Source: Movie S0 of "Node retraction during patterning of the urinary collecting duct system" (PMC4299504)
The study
The authors grow embryonic mouse kidneys in culture and use time-lapse imaging, with a simple computer model, to ask how the early branched tree of ureteric bud/collecting ducts is remodelled towards its mature form.

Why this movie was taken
It is the wide-field view of one kidney, isolated at E11.5 from an Lgr5-EGFP-ires-CreERT2 knock-in mouse embryo and grown in the low-volume Sebinger system, where a crowded cortex with nephrons surrounds a relatively empty medulla in which the collecting ducts are easy to see. No drug treatment is described. Single grey panel, apparently transmitted light (not stated); no fluorescent marker is evident. The methods give 7 days of culture before imaging, then one image every 15 min for 57 h; related still images are dated 9.4 days of culture and 1.2 days later. Which part of the recording the 114 frames cover, and their exact interval, is unsure. No clock or scale bar; scale of this file not stated.

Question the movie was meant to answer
Does the layout of the collecting duct tree (its branch points, and the lengths, angles and widths of its branches) change over time in culture, and if so how and where?

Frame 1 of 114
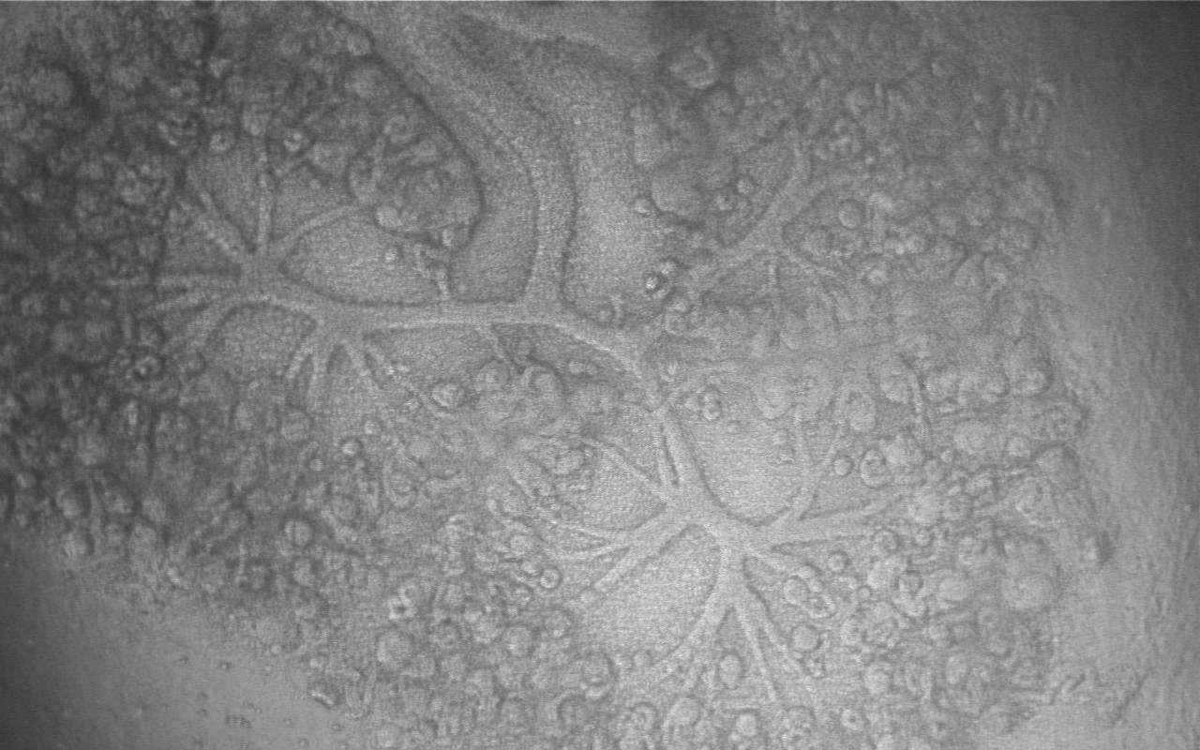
This embryonic kidney is built around a branching epithelial tree, the ureteric bud, whose trunk becomes the ureter and whose branches become collecting ducts. From other work, mesenchymal GDNF acting through Ret drives the bud tips to grow and divide repeatedly, while Wnt signals from the bud induce nearby mesenchyme to form nephrons. Tip bifurcation should leave a tree of successive two-way forks, yet in a mature kidney many long ducts converge near the pelvis. The experiment asks whether the ducts already laid down rearrange behind the tips, by shifting branch points or changing branch length, angle and width.

After about a week or more in culture, the organ has a clear cortex–medulla layout. The ureteric trunk enters the kidney and splits into two main arms, outlined by refraction at their epithelial edges. Each arm leads to hubs from which several slender ducts fan out toward the cortex, and a smaller fan lies to the other side of the trunk. Rounded and coiled profiles, probably developing nephrons, crowd the periphery, leaving sparse stroma between the ducts. So many ducts meeting at one hub suggests that forks have already merged, but one frame cannot show this; closely spaced branching could look similar.

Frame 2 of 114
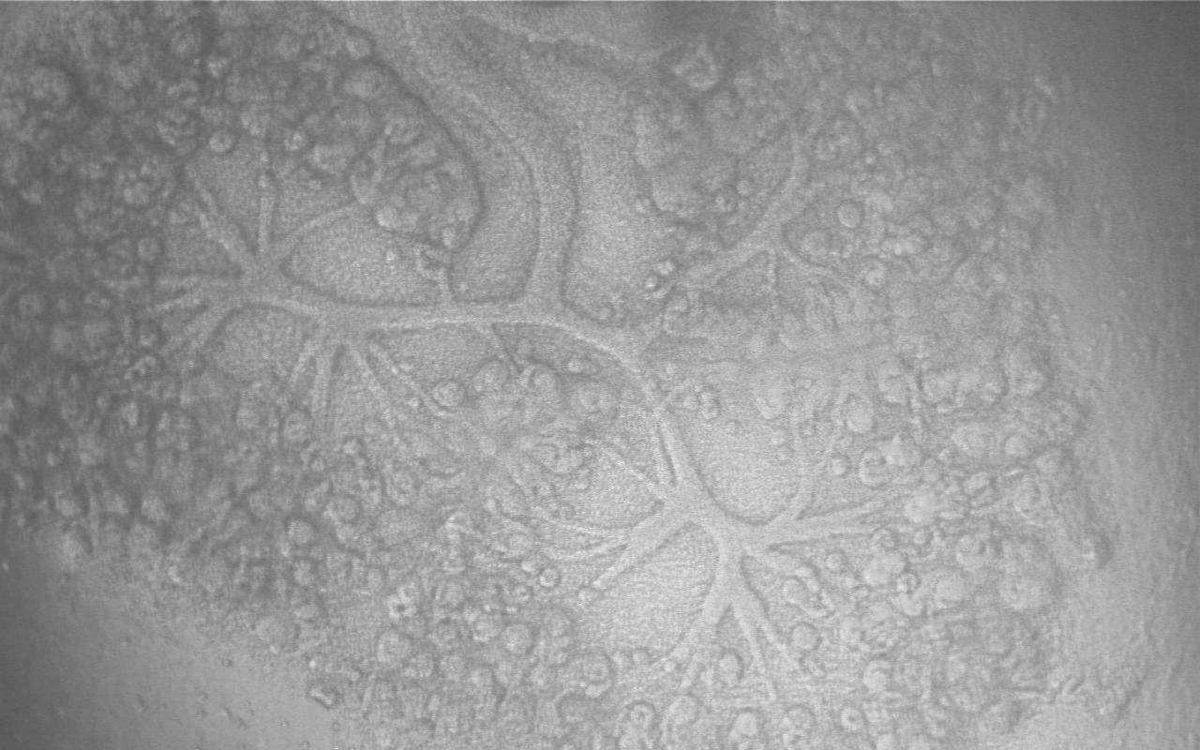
The collecting duct tree keeps the same layout over this single interval. The two main arms leave the ureteric trunk at the same places, and the same ducts fan out from each hub, with no fork merging and no branch clearly lengthening or widening. The farthest ducts and the cortical nephrons look softer, but brightness and focus shifted across the whole organ, so this is not evidence that ducts regressed.

That stability fits the tissue. Each duct is a continuous epithelial tube whose cells are held by junctions and basement membrane, so moving a branch point would probably require many cells to exchange neighbours, change shape or divide, along with the surrounding matrix giving way. Such work should take hours, whereas this step is probably well under one hour. The frame therefore serves as a baseline: any remodelling should appear as a slow, cumulative shift of forks relative to the trunk and to neighbouring hubs.

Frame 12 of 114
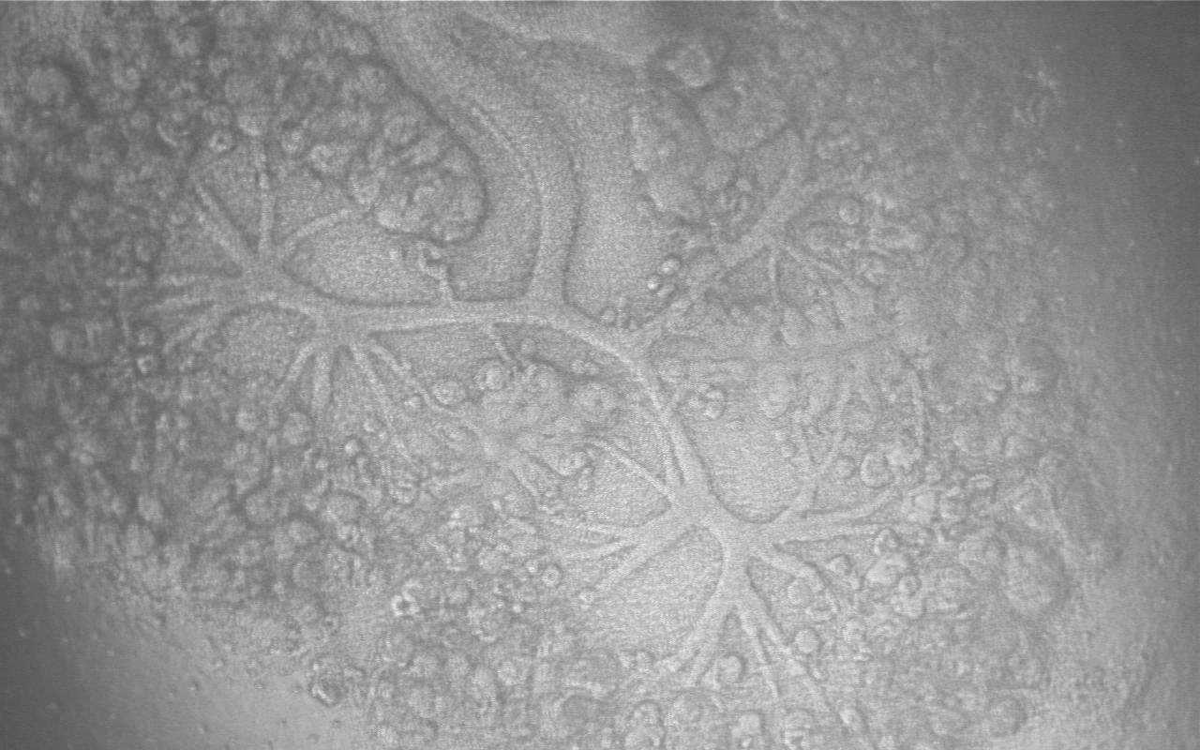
The collecting duct tree still holds its layout after what is probably a few hours. The ureteric trunk meets its two main arms at the same place, and both large hubs keep their sets of radiating ducts. No fork has clearly merged or travelled along its parent duct. If branch points move in this kidney, they do so more slowly than this interval can resolve, as expected when many joined epithelial cells must rearrange together.

The cortex is less static. Beyond the lower hub, rounded nephron profiles change outline and shift slightly against one another, and the organ's outer margin becomes less sharply defined. This probably combines tubule growth and coiling with flattening of the tissue, but focus changes could contribute. The small fan beside the trunk and the thin ducts near the lower hub also look clearer, most likely because they came into better focus; they are not evidence of new branching.

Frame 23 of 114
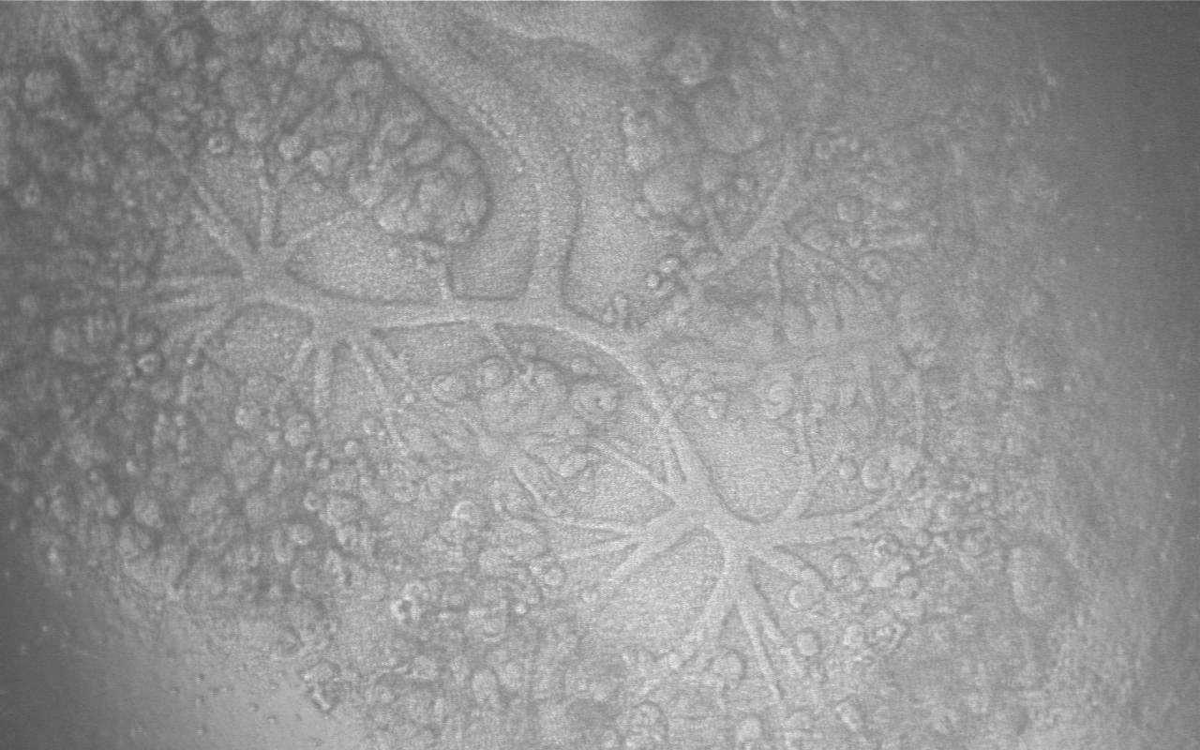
The collecting duct tree still shows no resolvable remodelling, although the nephron-rich tissue around it keeps changing. The most informative places are the short ducts linking neighbouring branch points within each large hub. If forks were merging, these links should shorten as cells moved out of them or the junctions travelled along the duct, but both keep about the same length. The main arms also keep their width and their angle to the ureteric trunk, so any rearrangement is slower than this interval reveals.

In the two nephron clusters flanking the trunk, rounded and coiled profiles alter their outlines, and the clusters' edges bulge slightly into the open stroma. Growing, folding tubules probably press outward there, where sparse stroma offers little resistance, though sharper focus accounts for some of the change. Beyond the lower hub, the organ margin and a large rounded body fade and partly return, so I would not read this as tissue loss or sustained flattening.

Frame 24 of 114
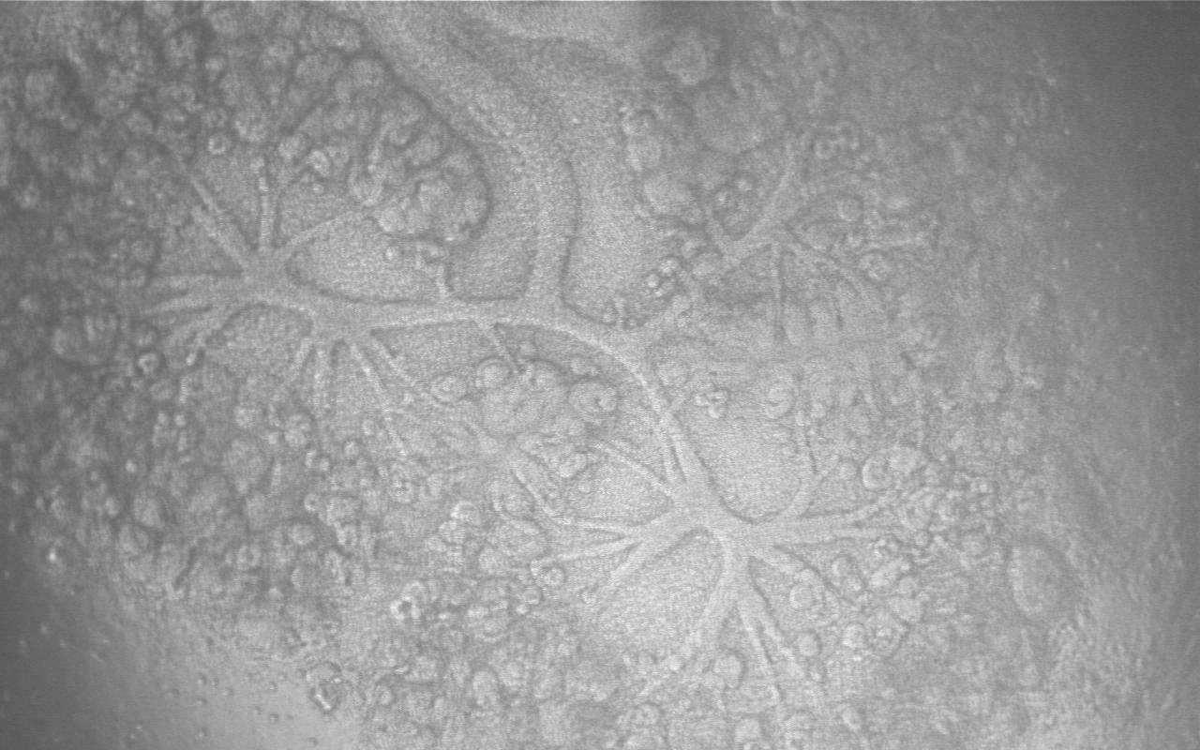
The collecting duct tree holds its arrangement over this single step, and no branch point moves measurably. A useful place to check is where slender ducts run almost alongside the lower main arm before joining it at the hub. If neighbouring ducts were fusing side by side, or their fork were moving along the arm, the narrow wedge of stroma between them would shorten from its closed end. That wedge keeps its depth, and the slender ducts on the hub's other side also meet at the same places. The epithelial walls and intervening matrix therefore hold these forks in place over this interval, though slower remodelling remains possible.

The nephron cluster between the main arms also keeps its rounded bodies in the same order. Some outlines and a curved duct nearby are clearer, but with the focus shifting this does not show tubule growth or a new branch.

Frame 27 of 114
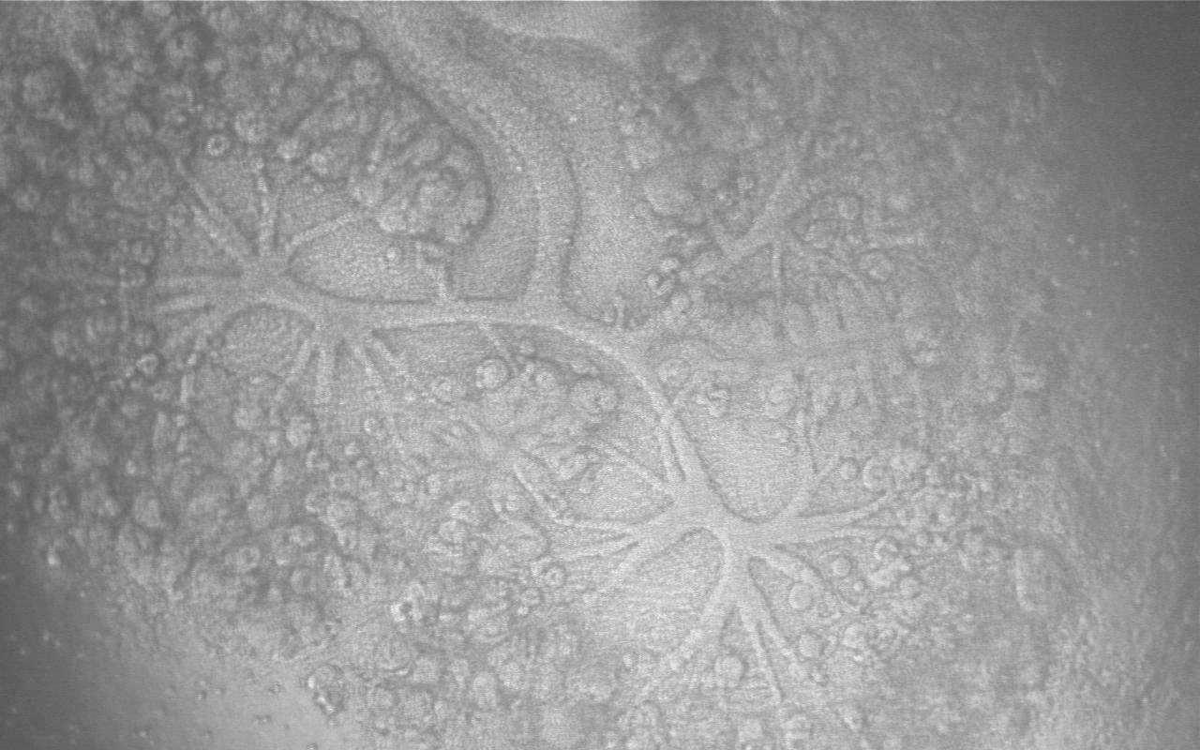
The collecting duct tree is again unchanged over these three steps, which probably cover less than an hour or so. At the hub nearer the ureteric trunk, the slender ducts running into the cortex on its far side still leave the parent duct at separate roots, in the same order, with the same notches of stroma between them. If two ducts were being drawn into one stem, their roots should crowd together and the notch between them should become shallower; neither happens.

The outer part of one long duct in this group fades while rounded nephron bodies elsewhere sharpen, but its root and course stay put, so a shift in focus explains this better than retraction. The neighbouring nephrons also keep their positions, so tubule growth does not visibly displace the ducts here. Slow remodelling remains possible, and these roots are good places to look for it over longer intervals.

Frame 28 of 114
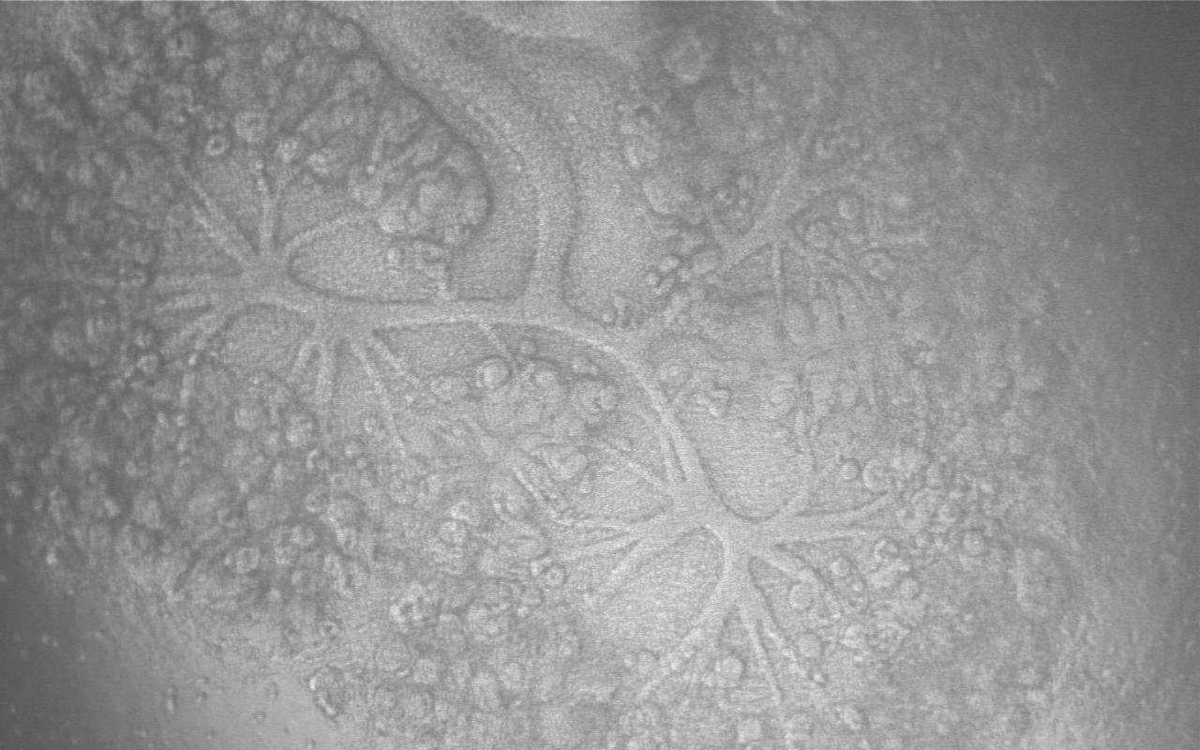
The collecting duct tree keeps its layout over this single step. Between the ureteric trunk and the nearer hub, two slim side ducts leave opposite sides of the main arm, and each root stays at the same distance from the trunk and from the other. If the arm were shortening, or its side branches sliding toward the hub, those spacings would change.

In the group of ducts I followed last time, one long duct can be traced well into the cortex again. An epithelial tube could hardly regrow that far in one step, so this supports my reading that its fading was a loss of focus rather than retraction. The side duct facing the nephron cluster can also be followed closer to a rounded nephron body. The duct may drain nephrons there, but the focal change means this shows neither growth nor a new connection.

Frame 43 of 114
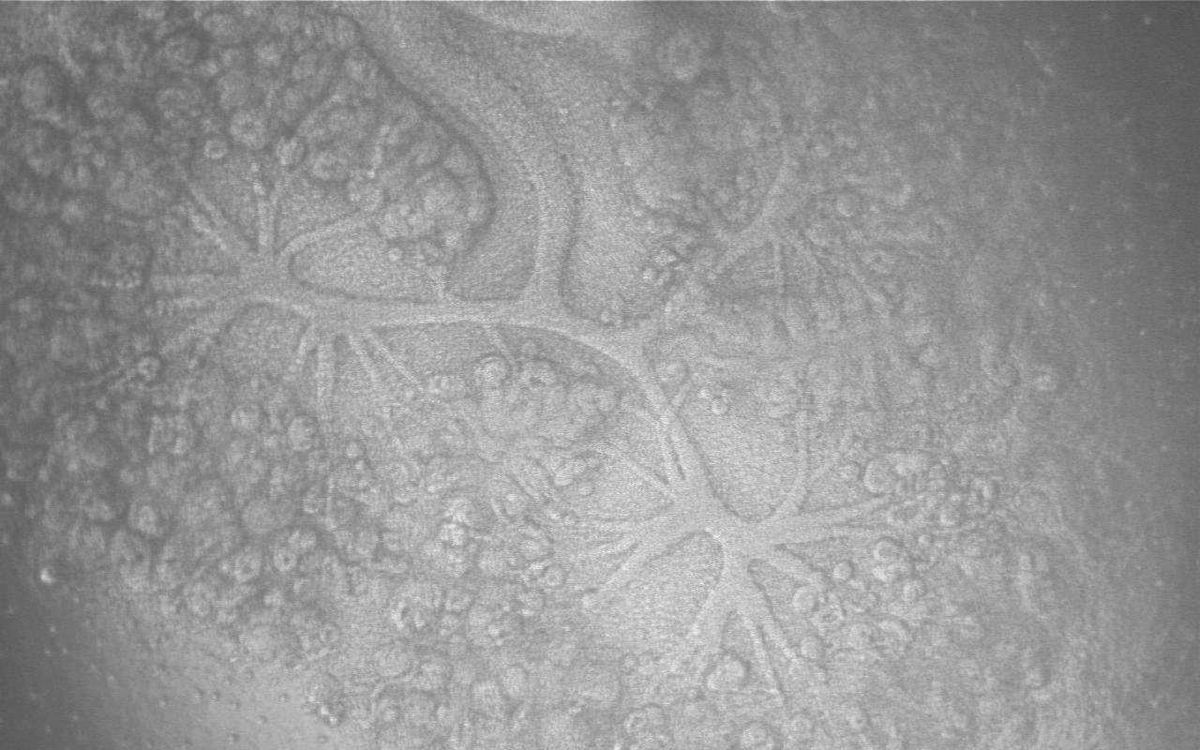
The collecting duct tree keeps its connections over these 15 frames, probably several hours, but some forks now begin to draw back toward their hubs. At the nearer hub, a slender duct on the ureter side of the arm divides as it approaches the cortex, and the stem below that division shortens by roughly a tenth while its two branches open into a clearer V. On the hub's other side, two neighbouring ducts separate slightly nearer the hub than before. The shifts are small, but both go the same way, as expected if cells leave the shared stem or the junction travels down it. Better focus may help show the second branch of the V, but would not by itself move both forks hubward.

At the lower hub, the large stromal pocket between two outward ducts narrows slightly, and the slit between the main arm and the slender duct beside it becomes shorter. The ducts still join in the same order, and the rounded pocket at the nearer hub barely changes.

In the cortex beyond the nearer hub, several rounded nephron bodies become more distinct and their outlines alter, yet recognisable ones, including a small ring-like profile, keep nearly the same positions. Growing tubules probably reshape the cluster locally, though focus explains part of this.

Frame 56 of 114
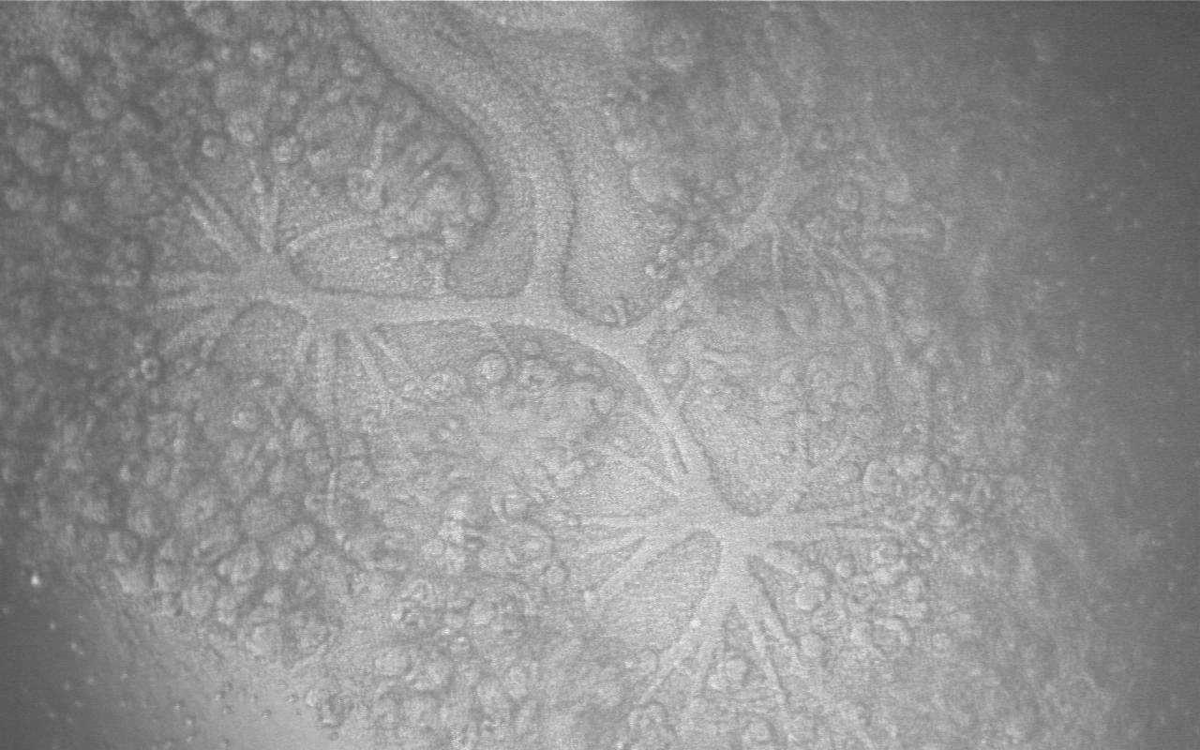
The lower hub visibly broadens over these 13 frames, probably several hours, while the tree keeps its connections. The thick duct that runs from this hub to its outermost fork widens by about a fifth, the hub itself by about 15%, and the stromal pocket between the two outward ducts narrows as epithelium advances from both sides. The fork between the lower main arm and the slender duct beside it also draws back a little toward the trunk. Epithelial cells are probably being added to the hub from the duct roots, although fluid stretching the lumen could widen it too. The widening builds up gradually, and blurred edges alone would not spread the walls this way.

The nearer hub changes more modestly: the paired ducts on its inner side part company slightly closer to the hub, and their roots remain separate.

Beyond the nearer hub, the cortical nephrons gradually gain sharper boundaries and look more tightly packed toward the organ margin. Expanding tubules probably press against one another there, although changing focus also contributes. Around the ends of the ducts running outward from the lower hub, rounded bodies change outline without clearly pulling those ducts along.

